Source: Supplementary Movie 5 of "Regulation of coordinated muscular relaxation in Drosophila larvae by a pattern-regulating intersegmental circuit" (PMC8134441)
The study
The authors examine Canon neurons, a class of segmentally repeated interneurons with ascending axons in the ventral nerve cord of third-instar larvae, and test what they do in the circuits for locomotion.

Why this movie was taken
To test the role of the Canon neurons' own chemical synaptic output. Isolated CNS, no muscles attached, spontaneously active. Canon-spGal4 drives the calcium sensor CD4::GCaMP6f (brighter when calcium rises; colour scale apparently dark blue low to yellow/white high) in Canon neurons of neuromeres A1-A6; the driver also targets Wave neurons and putative brain neuroblasts. The opening title card says control; the caption describes animals also expressing TeTxLC (tetanus toxin, blocks chemical transmission), so a TeTxLC part presumably follows under its own card; this order is not confirmed. Anterior is left. Spinning-disk confocal, 20x objective, about 10 frames per second, played at 3x speed. No printed clock or scale bar in the frames seen.

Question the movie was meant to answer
How does calcium activity in Canon neurons vary over time and along the nerve cord, and does it differ between control and TeTxLC preparations?

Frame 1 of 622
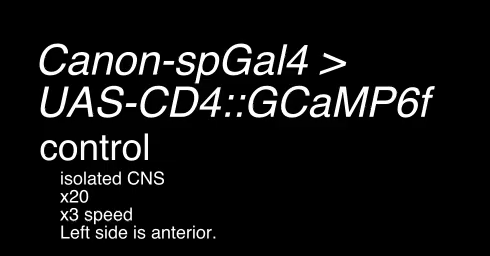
The system is the isolated central nervous system of a third-instar Drosophila larva, whose ventral nerve cord repeats a similar circuit in each neuromere. From other work, such cords keep generating fictive locomotion without muscles or sensory feedback: motor activity passes from one neuromere to the next, posterior to anterior for forward crawling and anterior to posterior for backward crawling. Canon neurons repeat along A1-A6 and send axons anteriorly, so each could carry information about its own segment's activity to segments ahead of it.

CD4::GCaMP6f, tethered to the membrane, brightens as calcium enters active neurites, so it should report when each neuromere's Canon neurons are recruited. Wave neurons share the driver and could add signal. TeTxLC cleaves neuronal synaptobrevin, stopping vesicle release while leaving the cell able to be excited and any gap junctions intact. If Canon activity changes under the toxin, their own chemical output must help shape it, either directly between Canon neurons or through a loop via other cells.

No tissue is visible yet. The card identifies a control isolated CNS, anterior to the left, at three times real speed, so the neurons' activity state is still unknown; this preparation should supply the baseline with transmission intact.

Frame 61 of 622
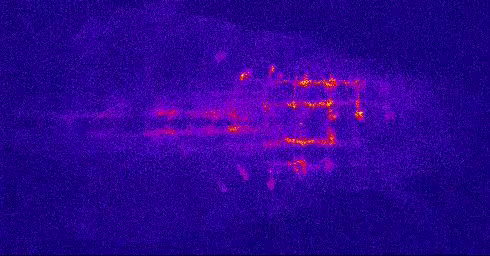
The control nerve cord now shows how its Canon neurons are laid out. Labelled cell bodies lie at the lateral edges of the cord, thin neurites cross between the two sides in repeated rungs, and longitudinal tracts run along each side, giving a ladder through the abdominal neuromeres. Two tracts flanking the midline continue forward toward the thorax and brain. They could be ascending Canon axons, but Wave neurons may also supply them: from other work, Wave neurons of A1-A3 send axons anteriorly [PMC12463391]. Only a calcium response would tell which tracts belong to Canon. If ascending Canon axons run here, one segment's Canon activity could reach several more anterior segments.

CD4::GCaMP6f is brightest in a few neighbouring posterior neuromeres and weaker in the anterior tracts. That could mean these segments' Canon neurons are being recruited together, probably as part of a fictive motor wave. Uneven expression, or some neurites lying out of focus, could give the same pattern. This is the first view of the tissue, so neither resting level nor wave direction can be read yet; activity would show as brightening that shifts between neuromeres.

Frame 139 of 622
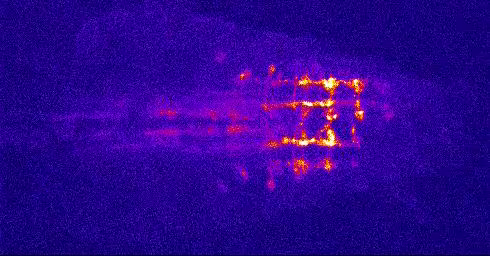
The control cord has now produced a wave of Canon activity that runs from anterior to posterior, the direction of fictive backward crawling. After a quiet stretch, calcium rose first in the anteriormost responding pair of lateral cell bodies, then neuromere by neuromere in cell bodies, crossing neurites and tracts, with successive peaks about 0.6 to 0.8 seconds apart if each movie frame is one acquired frame. About 3.4 seconds after the start, the fourth responding neuromere has just peaked, the fifth is still rising, and the anterior ones have dimmed. Both sides brightened together, so left and right Canon neurons are recruited as segmental pairs.

Two thin tracts running forward beside the brighter midline pair rose by 50 to 60% with the wave, while the midline pair did not change. The thin tracts are therefore the better candidates for active ascending Canon axons, though Wave axons could add signal. With ascending axons, each newly active segment would signal mainly to segments the wave has already passed. Canon output seems better placed to feed back on those segments than to push the wave onward; other interneurons probably carry it posteriorly.

The uneven resting brightness is mostly baseline, probably from expression or focus, since it held nearly steady until the wave began. A faint rear signal on one side was slightly raised beforehand and fell as the wave started.

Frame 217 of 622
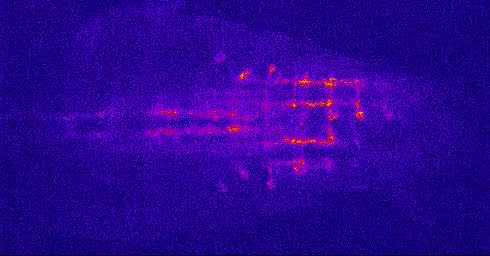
The Canon neurons have finished the backward wave and returned to rest. The wave first went on to the end of the labelled neuromeres: the fifth neuromere peaked on one side and about 0.4 seconds later on the other, and the rearmost followed within about 0.6 seconds of the first of these, if each movie frame is one acquired frame. Peak to peak, the wave crossed six neuromeres in about 3.2 seconds. Calcium fell to half about 1 second after each peak and to about one fifth by roughly 1.6 seconds. Firing probably stopped before the signal did, because calcium must be pumped out and GCaMP6f must release it.

The thin forward-running tracts also returned to baseline, at about the time the rear neuromeres did, as expected if axons from successive segments share them. For the next 5 seconds or so, no neuromere shows a clear rise. Canon neurons in this control therefore seem to be recruited in brief bursts tied to waves, with no sustained activity afterwards. The pause probably reflects the wider motor circuit waiting to start its next wave.

The same tracts and a few cell bodies remain brighter throughout, matching the pre-wave pattern and supporting uneven expression or focus as its cause. This quick, complete recovery gives a baseline for judging TeTxLC.

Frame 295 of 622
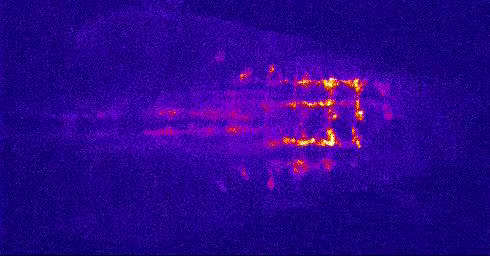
The control cord has started a second backward-type wave, so its circuit can repeat this pattern without sensory feedback. After nearly 4 further seconds of rest, anterior neurites began to brighten faintly. Paired anterior cell bodies and their crossing neurites followed, then the middle neuromeres flared, and now the fifth neuromere is at its peak, the rearmost is still rising, and the anterior cell bodies are back near baseline. The sweep so far took roughly 4 seconds from its first rise, assuming one movie frame per acquired frame. Successive peaks again came about 0.4 to 0.8 seconds apart, with left and right together, and each burst outlasted the delay to the next, so neighbouring neuromeres overlapped.

The longitudinal tracts just ahead of the active rear segments remain raised although the middle cell bodies have dimmed; on one side the tract is still about 70% above rest when the cell bodies at its front end are down to about 20%. The thin forward-running tracts stayed raised about twice as long after their peak as any one neuromere's cell bodies. This fits ascending axons carrying activity from successive segments into regions the wave has passed, supporting the feedback idea, but slower calcium clearance in neurites could look similar. Calcium in the axons alone cannot show what their synapses do.

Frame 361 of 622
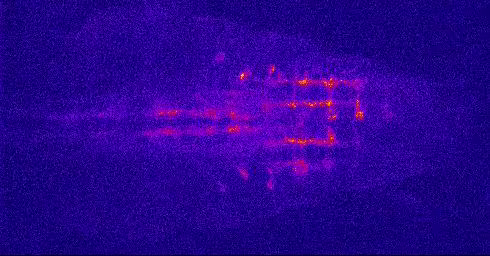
The Canon neurons have ended the second wave and returned to rest, so the cycle of brief recruitment and recovery repeats in this control. The rearmost labelled neuromere peaked just after its neighbour, so recruitment again reached the end of the labelled series, about 3.2 seconds after the first neuromere's peak. Most of the posterior calcium signal was lost within 11 frames, and the rest by about 22, or roughly 1 to 2 seconds if each movie frame is one acquired frame. That matches the first wave's recovery and crossing time.

For the next 4 seconds or so, no neuromere rises above flicker. The wider motor circuit is probably between waves; Canon calcium alone cannot say what sets this pause.

The longitudinal tracts lost their extra signal along with the rear neuromeres and settled at the same resting level as before the wave. Their late brightness was therefore a real rise added to a bright baseline. It ended when the rear cells did, which fits activity in axons ascending from those segments, though calcium clearance still shapes the decay.

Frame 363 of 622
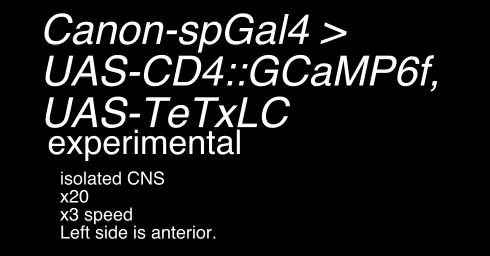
The control ends with its Canon neurons at rest after two complete backward-type waves, and the experimental preparation comes next: an isolated CNS in which the driver adds TeTxLC to the same calcium sensor. The card settles the order. No tissue is visible yet, so the toxin's effect is still unknown.

In these animals Canon neurons should still receive input and fire, but release little or no transmitter. If calcium waves keep the control's direction, its crossing time of about 3.2 seconds through all six neuromeres and its recovery of 1 to 2 seconds, other neurons probably set that pattern. Longer or more overlapping bursts would suggest that Canon output normally helps to end activity, perhaps through feedback onto segments the wave has passed; weaker bursts would suggest it supports recruitment.

Wave neurons share the driver, so they are probably silenced too, and toxin made during development could allow compensation. The control showed no forward wave, which limits comparison to the backward type.

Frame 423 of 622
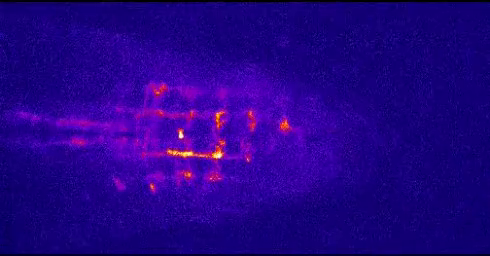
In the TeTxLC preparation, the Canon neurons have kept their basic layout despite the toxin. Paired lateral cell bodies, crossing neurites and longitudinal tracts still form a ladder through about six neuromeres, so blocking transmitter release has not grossly disrupted Canon growth, although finer wiring changes would not show. Two tracts also continue forward toward the thorax and brain, but the similar midline pair in the control did not respond to either wave, so these may not be Canon axons.

CD4::GCaMP6f is patchier than in the control. One longitudinal tract is very bright across roughly two middle neuromeres while its partner is dim, and some crossing neurites and one spot near the midline also stand out. The left and right Canon neurons may be active unequally here, unlike the paired recruitment in the control waves. Uneven expression or a tilted cord could give the same picture, and Wave neurites may contribute.

This is the first view of this cord, so resting level and wave direction are still unknown. Patches that persist between waves would point to baseline, whereas patches that fade or move along the cord would point to activity.

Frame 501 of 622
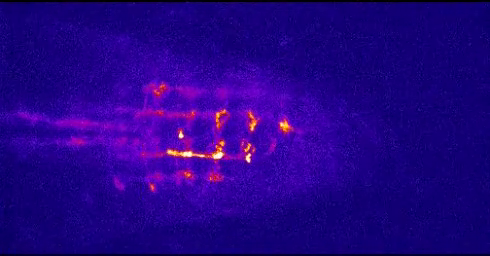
The Canon neurons can still be recruited with their transmitter release blocked, but the first backward-type wave fades after about two neuromeres. After about 3 seconds of rest, the anteriormost pair of cell bodies brightened on both sides, and roughly half a second after their peak the pair one neuromere back peaked with its crossing neurite. One side was brighter than the other, but both rose. The third neuromere rose only about 14%, where control neuromeres in the middle of a wave more than doubled. The two anterior pairs recovered within about 1 to 1.5 seconds of their peaks, much as in the control.

About 1.6 seconds after the second neuromere's peak, crossing neurites in the rear neuromeres began to rise almost together and are still raised, strongest on one side of the fifth. The delay alone would fit a weak wave crossing the middle. However, the near-simultaneous rear onset and the almost silent middle favour a separate posterior burst. Isolated cords without the toxin also start waves that fail to travel, called anterior and posterior bursts [PMC12088524], so one such event cannot be assigned to the toxin.

The bright tract and midline spot barely changed, so their brightness is probably baseline and not unequal left-right activity.

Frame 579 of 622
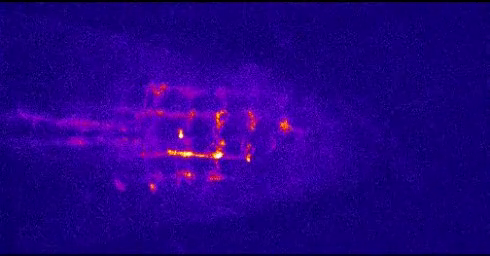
The TeTxLC cord has produced a second backward-type Canon wave, which went further than the first but died out before the rear neuromeres. The rear burst first ended, having lasted about 3 seconds, and the anteriormost pair rose as it faded. Then the second pair flared 0.8 to 1 second after the first, the third followed within 0.4 seconds, and the fourth rose weakly 0.2 to 0.4 seconds later. The second and third neuromeres rose by roughly 80 to 120% in their cell bodies on both sides, the fourth by only about 10 to 30%, and the fifth and sixth not at all. The control waves, by contrast, stayed strong into the fifth neuromere and reached the sixth.

The bright middle tract and the midline spot also pulsed, by about a quarter and a half, so they belong at least partly to neurons taking part in the wave, on top of a high baseline. Recovery to half took about 0.6 to 1.4 seconds, similar to the control or slightly slower in the second neuromere. Canon transmitter release therefore seems unnecessary for recruiting or ending these local bursts; other neurons probably supply that drive. What failed here is propagation to the rear.

Nearly 3 seconds after the wave ended in the fourth neuromere, one side of the fifth is beginning a small rise. That is too late, given the gaps between earlier peaks, to be the same wave continuing.

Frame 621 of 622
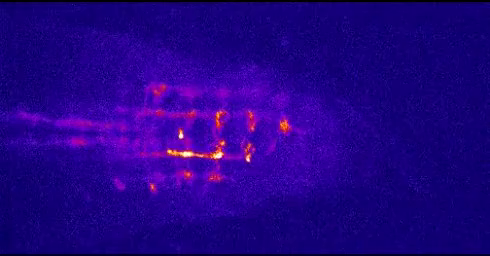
The TeTxLC cord ends without another wave, but its rear Canon neurites are not fully at rest. The rise on one side of the fifth neuromere continued in two steps, to about 30% and then about 50% above rest, and stayed raised for the last 2 seconds if each movie frame is one acquired frame. Its partner on the other side did not change, and a thin neurite behind it rose only slightly, so this is local, one-sided activity that did not spread. The anterior and middle neuromeres stayed quiet throughout.

Without Canon transmitter release, the cord has started two anterior-to-posterior waves at near-control local speed, and neither reached the rear as an unbroken wave. Other neurons can probably start and end each local burst, while Canon output may normally help the wave keep going, probably through premotor partners because the axons ascend. Spontaneous wave failure, patchy expression, focus or differences between animals could also explain it. From other work, about 12% of synchronous anterior events in isolated cords without the toxin were not followed by a wave, with wide variation between animals [PMC4637366]. Two failures out of two are suggestive and no more. Deciding needs ratio-normalised (ΔF/F) traces from several cords.

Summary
The isolated larval nerve cord generates motor-like activity without muscles or sensory feedback, and paired Canon neurons in successive neuromeres are recruited as it travels. In the control (frames 61–361), two Canon waves ran anterior to posterior, the direction of fictive backward crawling. Each passed through six neuromeres, about 3.2 seconds from the first to the last peak, usually with 0.6 to 0.8 seconds between neighbours. Each neuromere recovered within 1 to 2 seconds (frames 139, 217, 295, 361). Times assume one movie frame per acquired frame. Thin tracts running forward rose with each wave, while the brighter midline pair did not, so the thin ones are the likelier active ascending axons. Canon output probably reaches mainly segments that a backward wave has already passed.

In the TeTxLC cord (423–621), the ladder of Canon neurites was grossly normal and two backward-type waves began on both sides. The first was strong in only two neuromeres (before 501). The second was strong in three, weak in the fourth and absent from the rear (before 579). Local recovery was close to control. A separate-looking burst of about 3 seconds occurred in the rear neuromeres around 501, and one side of the fifth neuromere was still raised at the end (621).

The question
The movie answers this well for these two cords, but not in general. In control, Canon calcium varies as brief, bilaterally paired bursts that travel the whole labelled series and recover fully (139, 217, 295, 361). With TeTxLC, bursts start at the same anterior end, travel in the same direction and recover at a similar speed, but the wave stops partway (501, 579).

This suggests that output from neurons in this driver helps a backward wave keep travelling, though it is not needed to start one or to end each local burst. It is not proof. There is one cord per condition with two waves each, isolated cords without the toxin also abort waves [PMC12088524, PMC4637366], and uneven resting brightness could hide weak recruitment. The driver also targets Wave neurons, so the effect may not come from Canon neurons alone.

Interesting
1. Backward-type waves ended after two and four neuromeres under TeTxLC. Canon neurons are described as cholinergic and strongly connected with each other and with premotor interneurons [PMC12088524]. Because their axons ascend, they may sustain the wave through a premotor loop or by resetting segments it has passed, more than by pushing it posteriorly. Confidence is moderate that the waves stopped and low for the cause. Recording motor neurons alongside Canon neurons would show whether the motor wave itself fails; acute silencing with a Canon-only driver would exclude compensation and Wave effects.

2. Bursts ended at similar speed with and without transmitter release. Local burst ending may depend on other neurons' inhibition or on intrinsic properties. Confidence is moderate for recovery speed, but low for cause, since calcium clearance and GCaMP6f could set the decay. Voltage imaging or patch recording would show when firing stops.

3. In control, tracts ahead of active rear neuromeres stayed raised after middle cell bodies dimmed (295), and the thin forward tracts outlasted any one neuromere's burst. Ascending axons may deliver signals from later segments to those the wave has passed, perhaps helping to end motor activity there. Confidence is low to moderate, because neurites may clear calcium slowly. Activating one segment's Canon neurons while recording motor neurons further anterior would test this.

4. Rear signal fell around the time each anterior wave began: faintly in control, and clearly before the second TeTxLC wave, when the rear burst ended. The start of a backward wave may shut down posterior activity, as forward and backward waves are largely mutually exclusive in isolated cords [PMC12088524]. Confidence is low, with few events and a faint control signal. Recording posterior motor neurons during many wave onsets would test it.

